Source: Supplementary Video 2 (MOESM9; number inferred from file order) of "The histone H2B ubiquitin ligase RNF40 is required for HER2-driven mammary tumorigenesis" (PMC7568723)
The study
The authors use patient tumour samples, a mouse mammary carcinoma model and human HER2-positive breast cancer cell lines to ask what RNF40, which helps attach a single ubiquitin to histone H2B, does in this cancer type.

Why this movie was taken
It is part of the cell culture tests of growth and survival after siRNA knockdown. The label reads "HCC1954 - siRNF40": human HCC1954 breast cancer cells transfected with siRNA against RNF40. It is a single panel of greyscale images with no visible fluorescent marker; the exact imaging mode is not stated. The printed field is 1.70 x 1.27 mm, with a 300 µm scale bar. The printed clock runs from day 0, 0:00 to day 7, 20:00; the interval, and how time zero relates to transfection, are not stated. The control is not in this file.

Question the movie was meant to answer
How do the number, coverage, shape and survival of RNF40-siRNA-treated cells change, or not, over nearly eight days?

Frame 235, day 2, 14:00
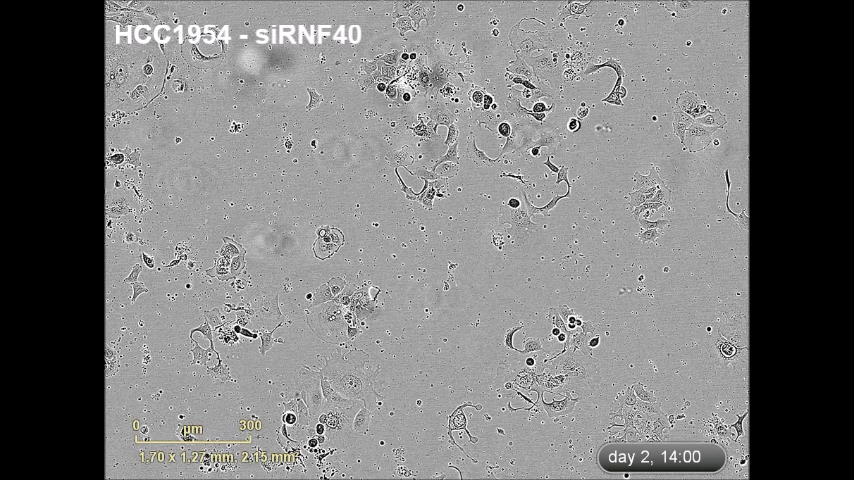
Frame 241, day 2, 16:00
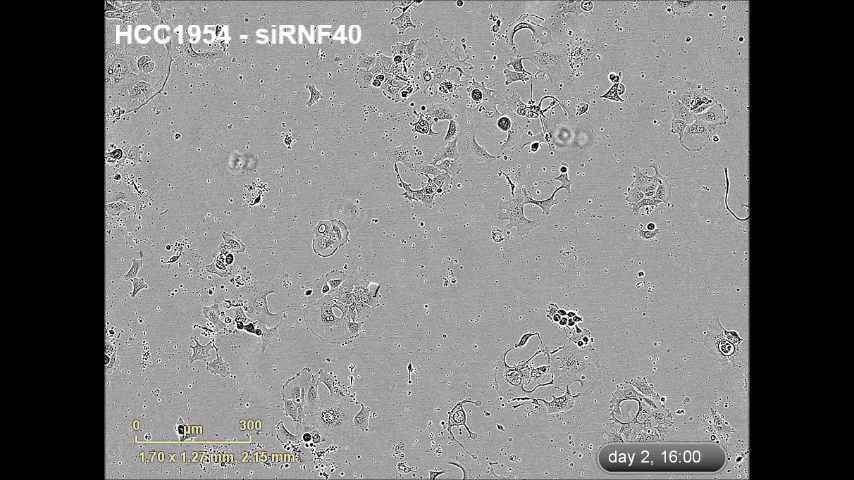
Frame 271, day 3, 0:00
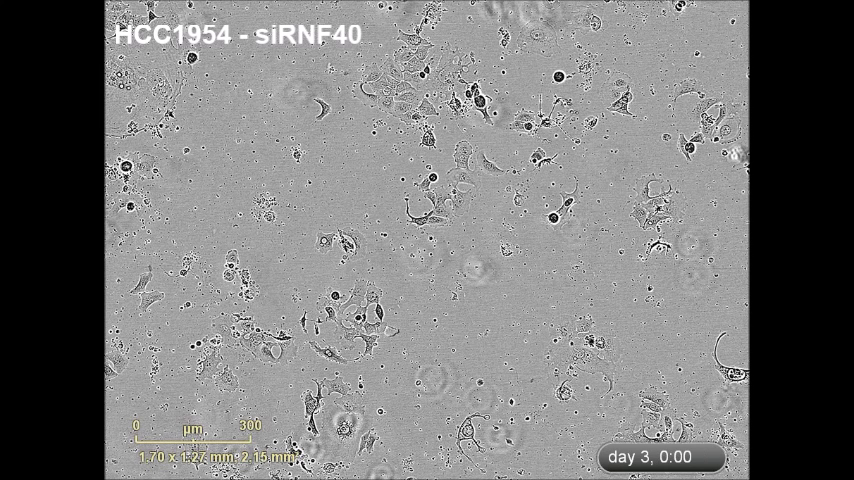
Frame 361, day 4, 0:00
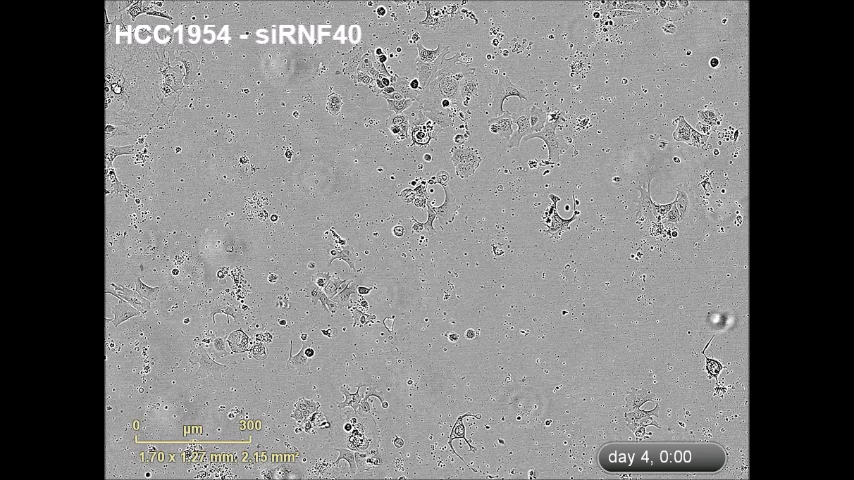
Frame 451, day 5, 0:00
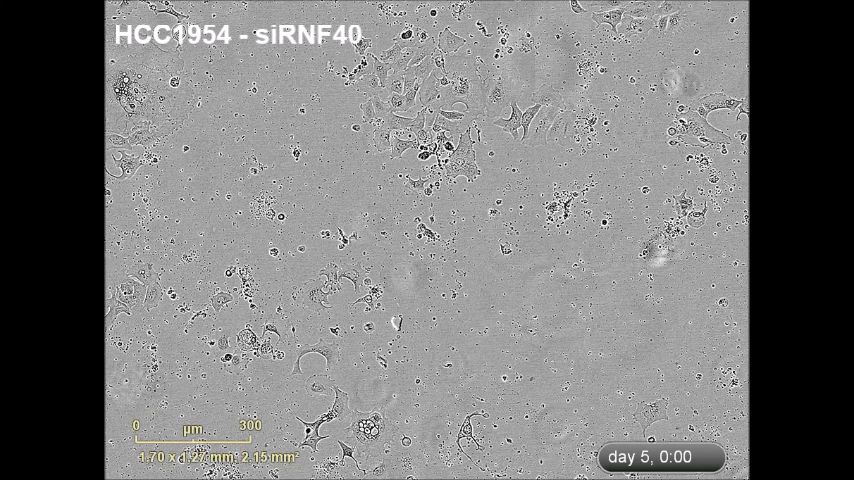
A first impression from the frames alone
A single-looking granular disc resolves into several bordered cells within hours. Frames: at day 4, 0:00 there is one attached, granular, disc-shaped patch with no clear inner borders. By day 4, 6:00 the same disc outline is divided into about half a dozen cells, and by 10:00 these are separate flat cells. Smaller or slower versions occur elsewhere in the movie. Established knowledge: one ordinary mitosis gives two cells, and this line is generally reported to double in roughly two days, so six hours is too short for serial divisions. Inference: either a compact, piled-up cluster flattens until its borders become visible, or a polyploid or multinucleate cell splits into several smaller cells by multipolar or delayed cytokinesis. The second route could seed survivors in a stressed, knocked-down culture. The first is more likely, but the repetition deserves a check.

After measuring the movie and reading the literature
Granular disc is probably a freshly divided cluster
The one disc that seems to split into several cells was preceded by two flat cells that rounded up, clumped and flattened again as four cells, and at least two similar discs form in the control culture, so a special splitting of one abnormal cell is not needed to explain it.

The first reader saw a granular disc become several cells within hours and asked whether one abnormal cell had split. The change is real, but the disc did not begin as one cell.

What counts against my account comes first. Images are 2 h apart and nothing is labelled, so neither division was caught. The two dark balls just before the disc measure 25 and 18 px2, the size of daughters, not of the three single mitotic cells measured (36-51 px2). And in six simple divisions that I could read, borders appeared within two images in four and were delayed in two.

What is seen: at day 4, 0:00 the patch shows no readable borders; by 4:00-6:00 borders are clear, and from 8:00 there are four flat cells, not six. Backwards in time, two flat bordered cells stood there for about 10 h (frames 295-331). At frame 339 both were gone and two touching balls lay in their place; at 347 a compact dome; at 355-361 it flattened into the disc. Hand outlines grow from 1,630 to 4,860 to 7,760 um2. The two cells appear to come from one division 22-24 h earlier, after which that pair too re-spread as a seamless oval.

The other cited sites agree: none of the three began as a single-looking cell. Left of the island, two rounds of rounding precede the patch; the late clump was multicellular throughout. The control movie has at least two comparable discs, and a twin pair that draws a flat cell into a dome. The look therefore does not need RNF40 loss; rates were not compared.

What is inferred: neighbouring, probably sister, cells divided close together, clumped and flattened until borders showed. That it was an ordinary cluster I hold at about 90%; that each of two sisters divided once, about 75%. Hidden borders from overlap are untested.

The nearest paper opened, PMC7614879, films rounded daughters re-spreading, sometimes with one off the substrate; PMC6303304 shows sisters dividing about 2 h apart. What remains new is only this example.

The source text uses the videos for growth and apoptosis. Fig. 4F shows fixed multi-nucleus patches with one outer outline in control and knockdown alike, without comment in its legend; these could be clusters or multinucleate cells. Lower ROCK1 keeps failed cytokinesis conceivable, at a few per cent. Nuclear and membrane labels every 5-10 min would settle it.

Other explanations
1) A polyploid or multinucleate cell split by multipolar or delayed cytokinesis: about 6%. For: daughter-sized balls at f339; multi-nucleus patches in Fig. 4F; ROCK1 down (Fig. 3G-H) and MITOTIC_SPINDLE gene set enriched (Fig. S3B); ROCK inhibition gives cytokinesis failure in BRCA2-deficient cells. Against: two bordered flat cells for about 10 h before (f295-331); similar discs in the control.
2) Only one of the two cells divided and the fourth cell came from an unseen later division or a neighbour: about 15%; still an ordinary cluster, so it shares the 90%. For: ball sizes; control f309-317, where a twin pair drew in a flat cell. Against: open ground around the disc f347-369, no visible joiner.
3) Re-attachment of a floating clump: about 3%. Floating debris is common, but place and time match the lost doublet.
4) Focus or splice artefact: under 1%. Surrounding debris is sharp at f361; an out-of-focus floater covers part of the disc only at f369.

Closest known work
Nearest: PMC7614879 (opened), bright-field time-lapse of unlabelled MCF10A: cells round, divide and re-spread; Ras can leave one daughter off the substrate so the pair spreads unequally. Same: post-mitotic re-spreading and vertical stacking. Differs: single divisions, minutes scale, no cluster of four and no hidden borders.
PMC6303304 (opened): leukaemia cells, cycle 19.7 +/- 2.6 h, sister difference 2.3 +/- 2.7 h, r = 0.85. Same: sisters divide nearly together. Differs: non-adherent cells.
PMC6721694 (opened): polyploid MGC-803 and MCF-7 cells dividing multipolarly; the rival, with a single polyploid mother not seen here.
PMC10185344 (opened): ROCK inhibition and cytokinesis failure in BRCA2-deficient cells; plausibility only.
PMC6604314 (opened): RNF40 loss in colorectal cells raises apoptosis without cell cycle change; cites G2/M arrest in MCF-7.
Left as new: only the example itself in this line (two cells to a mound to four cells); no new principle.

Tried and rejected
Automatic patch areas leaked over the whole field and were discarded; areas are hand outlines. Scale bar reading mixed with the text line, so field width was used. Pair detector mixes dying and dividing cells; its counts (78 siRNF40, 48 siCont up to f330) are not a rate. I first took the f339 balls as two mitotic cells; sizes did not support it. I also first used the f17 siRNF40 cell as a case of delayed border; at higher zoom its seam is visible by f25-31, so it counts against delay. Knockdown-specific disc: rejected.

